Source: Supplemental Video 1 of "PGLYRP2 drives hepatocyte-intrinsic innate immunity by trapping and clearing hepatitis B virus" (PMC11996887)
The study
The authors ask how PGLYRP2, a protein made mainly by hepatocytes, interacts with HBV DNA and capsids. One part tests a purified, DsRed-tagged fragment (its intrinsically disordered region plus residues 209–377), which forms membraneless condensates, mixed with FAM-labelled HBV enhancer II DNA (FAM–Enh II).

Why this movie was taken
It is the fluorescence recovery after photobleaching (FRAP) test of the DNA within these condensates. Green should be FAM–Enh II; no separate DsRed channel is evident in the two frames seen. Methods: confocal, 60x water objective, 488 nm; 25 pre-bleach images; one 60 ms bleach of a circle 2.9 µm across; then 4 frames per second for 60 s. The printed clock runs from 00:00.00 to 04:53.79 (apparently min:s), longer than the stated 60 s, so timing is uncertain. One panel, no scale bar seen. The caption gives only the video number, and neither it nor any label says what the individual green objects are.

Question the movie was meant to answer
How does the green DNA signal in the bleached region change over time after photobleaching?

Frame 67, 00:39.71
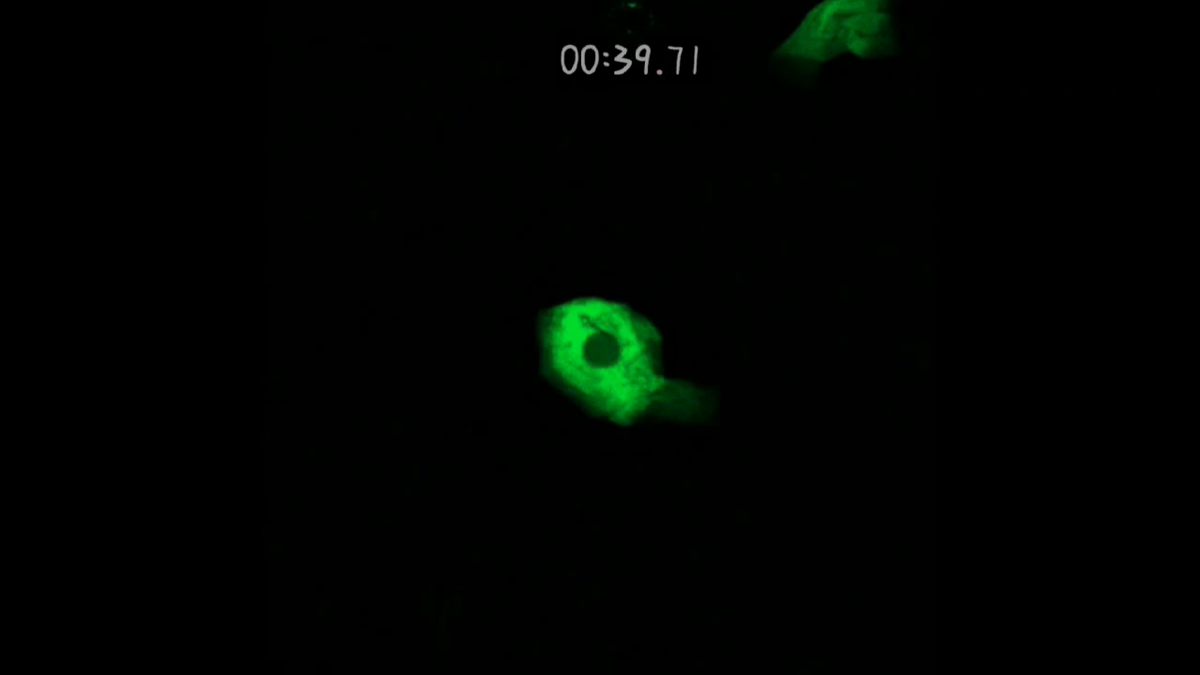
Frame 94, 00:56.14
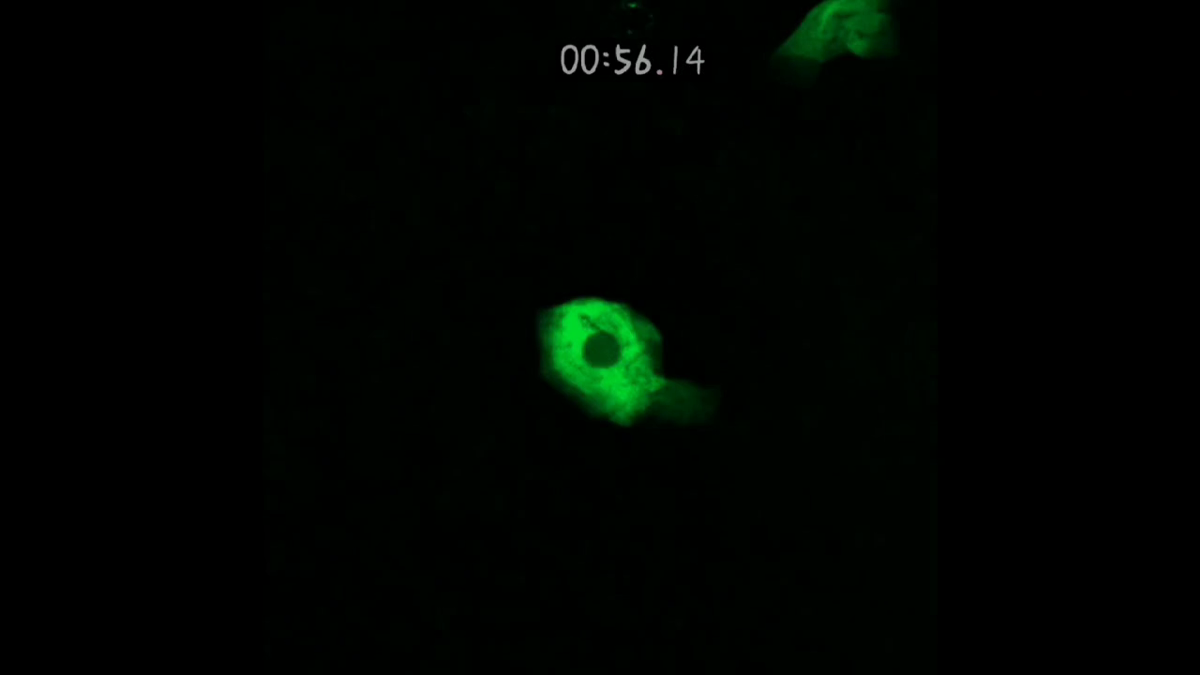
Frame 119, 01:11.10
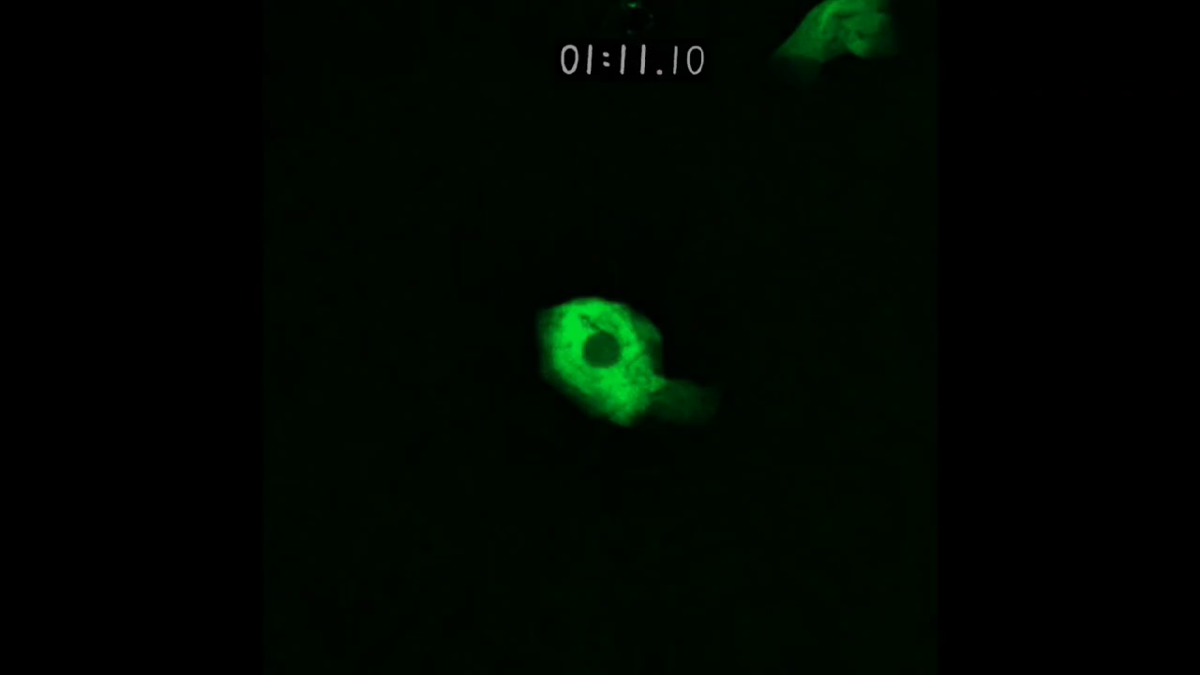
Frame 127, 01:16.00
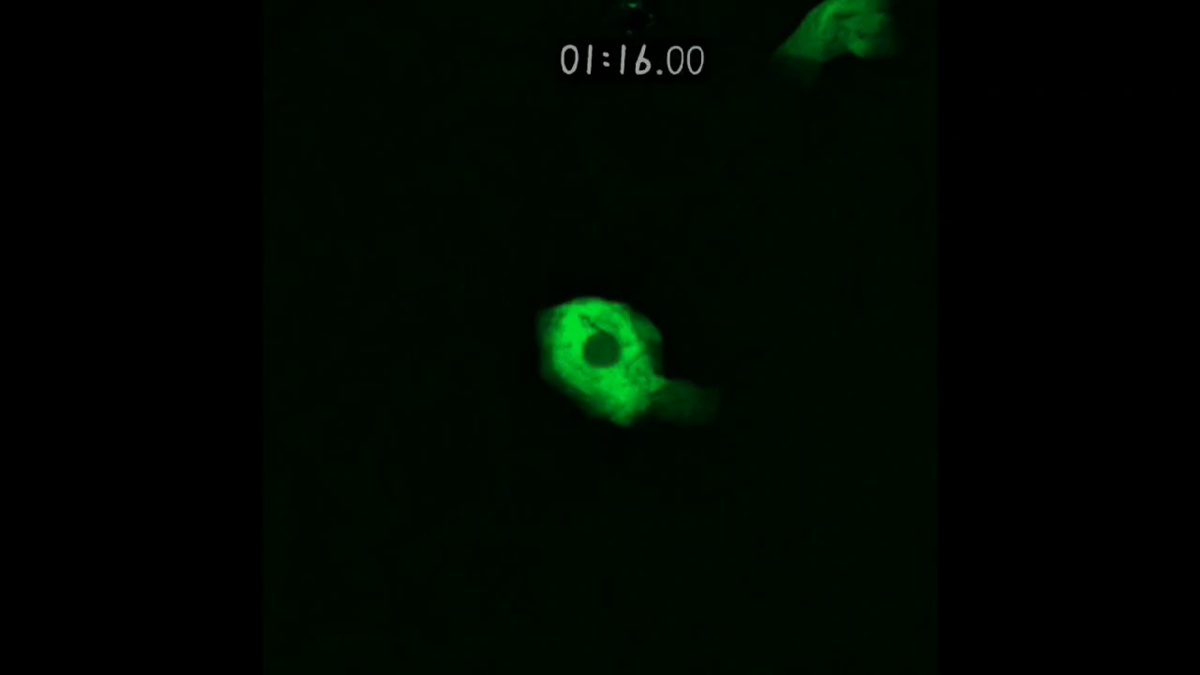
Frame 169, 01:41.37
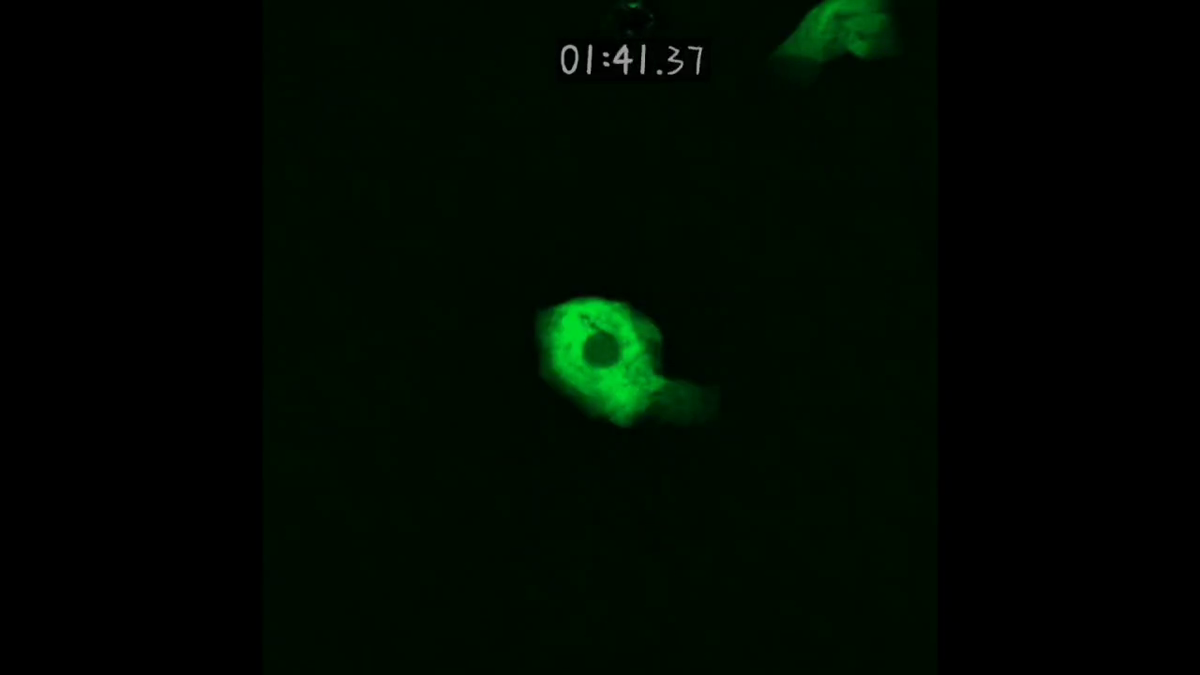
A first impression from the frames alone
FAM signal returns late, evenly and only in part, while the rim stays sharp. The circle stays dark with almost no relative gain for about two clock minutes. It then brightens as a flat disc, mainly from about frame 239 to 343, and levels off well below its surroundings. The earlier notes estimated a return of roughly three tenths of the loss. Simple mobile DNA should return fastest just after the bleach, and sideways diffusion should blur the rim first. A late, even return points to another route: exchange through the thickness of the body or with the solution, FAM leaving a dark state, slow loosening of the network, or drift into a less bleached layer. If the change is molecular, most enhancer DNA is held and a minority is released only after a delay.

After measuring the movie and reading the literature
Late, even, partial brightening of a bleached spot
In one movie, a bleached spot in a clump of protein and fluorescent viral DNA regains about three tenths of its lost light, mostly after about two minutes and without filling in from the sides, but some unbleached parts of the clump brighten just as much, so this cannot be taken as DNA being released late.

This is one bleached circle in one large, creased protein-DNA body in one movie, so nothing here extends to condensates in general. The tests that would decide the cause (z-stack, focus lock, two bleach sizes, a second bleach) cannot be run on it.

The first reader saw the circle stay dark for about two minutes, then brighten as a flat disc with a sharp rim. Most of this is in the pixels. The circle falls in four steps from 211 to 61 counts, with no regain between them, and then climbs to 125 while the surrounding liquid climbs from near zero to 37. I corrected for this with three unbleached references. All three give a late, faster phase and a return of 25-29% of the loss, against 43% uncorrected. The wait is less certain: at 124 s the return is 4%, 9% or -4% depending on the reference.

The fill is radially flat and the radius unchanged. Sideways diffusion returning 30% at the centre would widen the edge to about 31 px; it is about 10. In this disc the DNA signal is almost fixed sideways, and the gain comes by another route. A mild tilt and a small shift late on show that it is not perfectly even.

The strongest point against a molecular reading came from independent unbleached discs. At frames 311-376 none of 34 brightens beyond prediction as much as the bleached one, but by the end one of 34 does. Texture fades by over a third, a dark crease partly fills and one flank dims. I think a slow change in optical section or shape, plus liquid fluorescence, is likeliest (about 55%). This too is incomplete: the crease fills before the disc does, and the normalised edge is equally sharp at start and end. Loading or exchange with the liquid is the main rival (about 30%); the liquid rise looks largely real, since a dark particle stays at 8, but disc and liquid do not rise in step. Late release of a held fraction has no specific support.

The paper reports slow recovery and plots a nearly straight average rise to about 72%. The movie's disc reaches 61% raw, 44% after subtracting the liquid. The printed 240 s still does not look like this movie at that time and, by eye only, resembles frames after the first bleach step. The supplementary figure linked to Figure 3 shows docking only.

Slow, incomplete DNA recovery is known in HP1alpha-DNA condensates. The late, flat form was not found in print, but is too confounded here to count as a finding.

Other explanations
1. Axial or solution exchange, or loading of new FAM-DNA from the liquid. About 30%. For: flat fill; liquid rises to 37 while a dark particle stays near 8, so the rise looks largely like real liquid fluorescence; the field-wide gain exceeds the whole body's signal, so the visible body is not its source. Against: the liquid climbs steadily from frame 90 while the raw disc nearly stops after frame 395; the liquid-subtracted rim falls from about 180 to 147.

2. Display or black-level change as the full account. About 10%. For: early black clipping, stable ceiling, slope-plus-intercept fit. Against: the liquid-minus-particle difference grows from 16 to 29 after the particle is above zero; the disc exceeds the mapping, and all 34 unbleached discs at frames 311-376.

3. Delayed release of a DNA minority by network loosening. About 4%. For: partial, late gain. Against: the delay's length depends on the reference; loosening should broaden the edge and explains neither the liquid nor the unbleached changes.

4. Slow FAM dark-state return. About 1%. It should begin at once; no regain between bleach steps.

5. Sideways diffusion as the main route. Under 1%.

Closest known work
Nearest opened: PMC13618613 (passages). HP1alpha-DNA condensates: DNA recovers more slowly and less completely than protein in non-spherical bodies with partly immobilised DNA. Same: slow, partial DNA return. Differs: bleach comparable to condensate size; no delayed flat return in the passages read. What is left as new is only the late, flat, sharp-rimmed form in one body, which is confounded here.

PMC11996887 (source, passages opened): slow recovery, same experiment.
PMC11672287 (passages opened): ABCF1-cccDNA droplets; the protein was bleached, not the HBV DNA; about 50% return in 200 s.
PMC8580480 (passages opened): spatial FRAP of condensates; mentions a small, fast, uniform recovery of unknown cause. Uniform, but fast.
PMC13645380 (passages opened): theory of exchange limited by dilute phase, interface or network attachment.
PMC9758202 (passages opened): half-bleach signature of internal mixing, different from what is seen here.
PMC12490016 (search listing only): protamine aggregates double-stranded DNA.

No paper with this exact form was found; searches covered open titles and abstracts only.

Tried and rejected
- Constant disc-to-surround ratio after liquid subtraction (the reader's refutation): rejected, 0.34 -> 0.60.
- Uniform added veil as the full cause: rejected.
- Sideways diffusion: simulated, rejected as main route.
- Plain lateral drift: body shifts under 1 px, too small for a 38 px disc.
- Ceiling saturation: 2-3% of body pixels at or above 215; may compress bright pixels but does not make the disc.
- Single defocus: not fully supported; crease and disc change at different times.
- A strict two-minute wait: weakened; it holds with the main body and near rim as reference, is softer with the second body.
- 'The disc exceeds every unbleached patch', true of 404 overlapping body patches, failed with 34 independent discs at the end.
- Liquid subtraction before about frame 90 is uncertain because black is clipped.

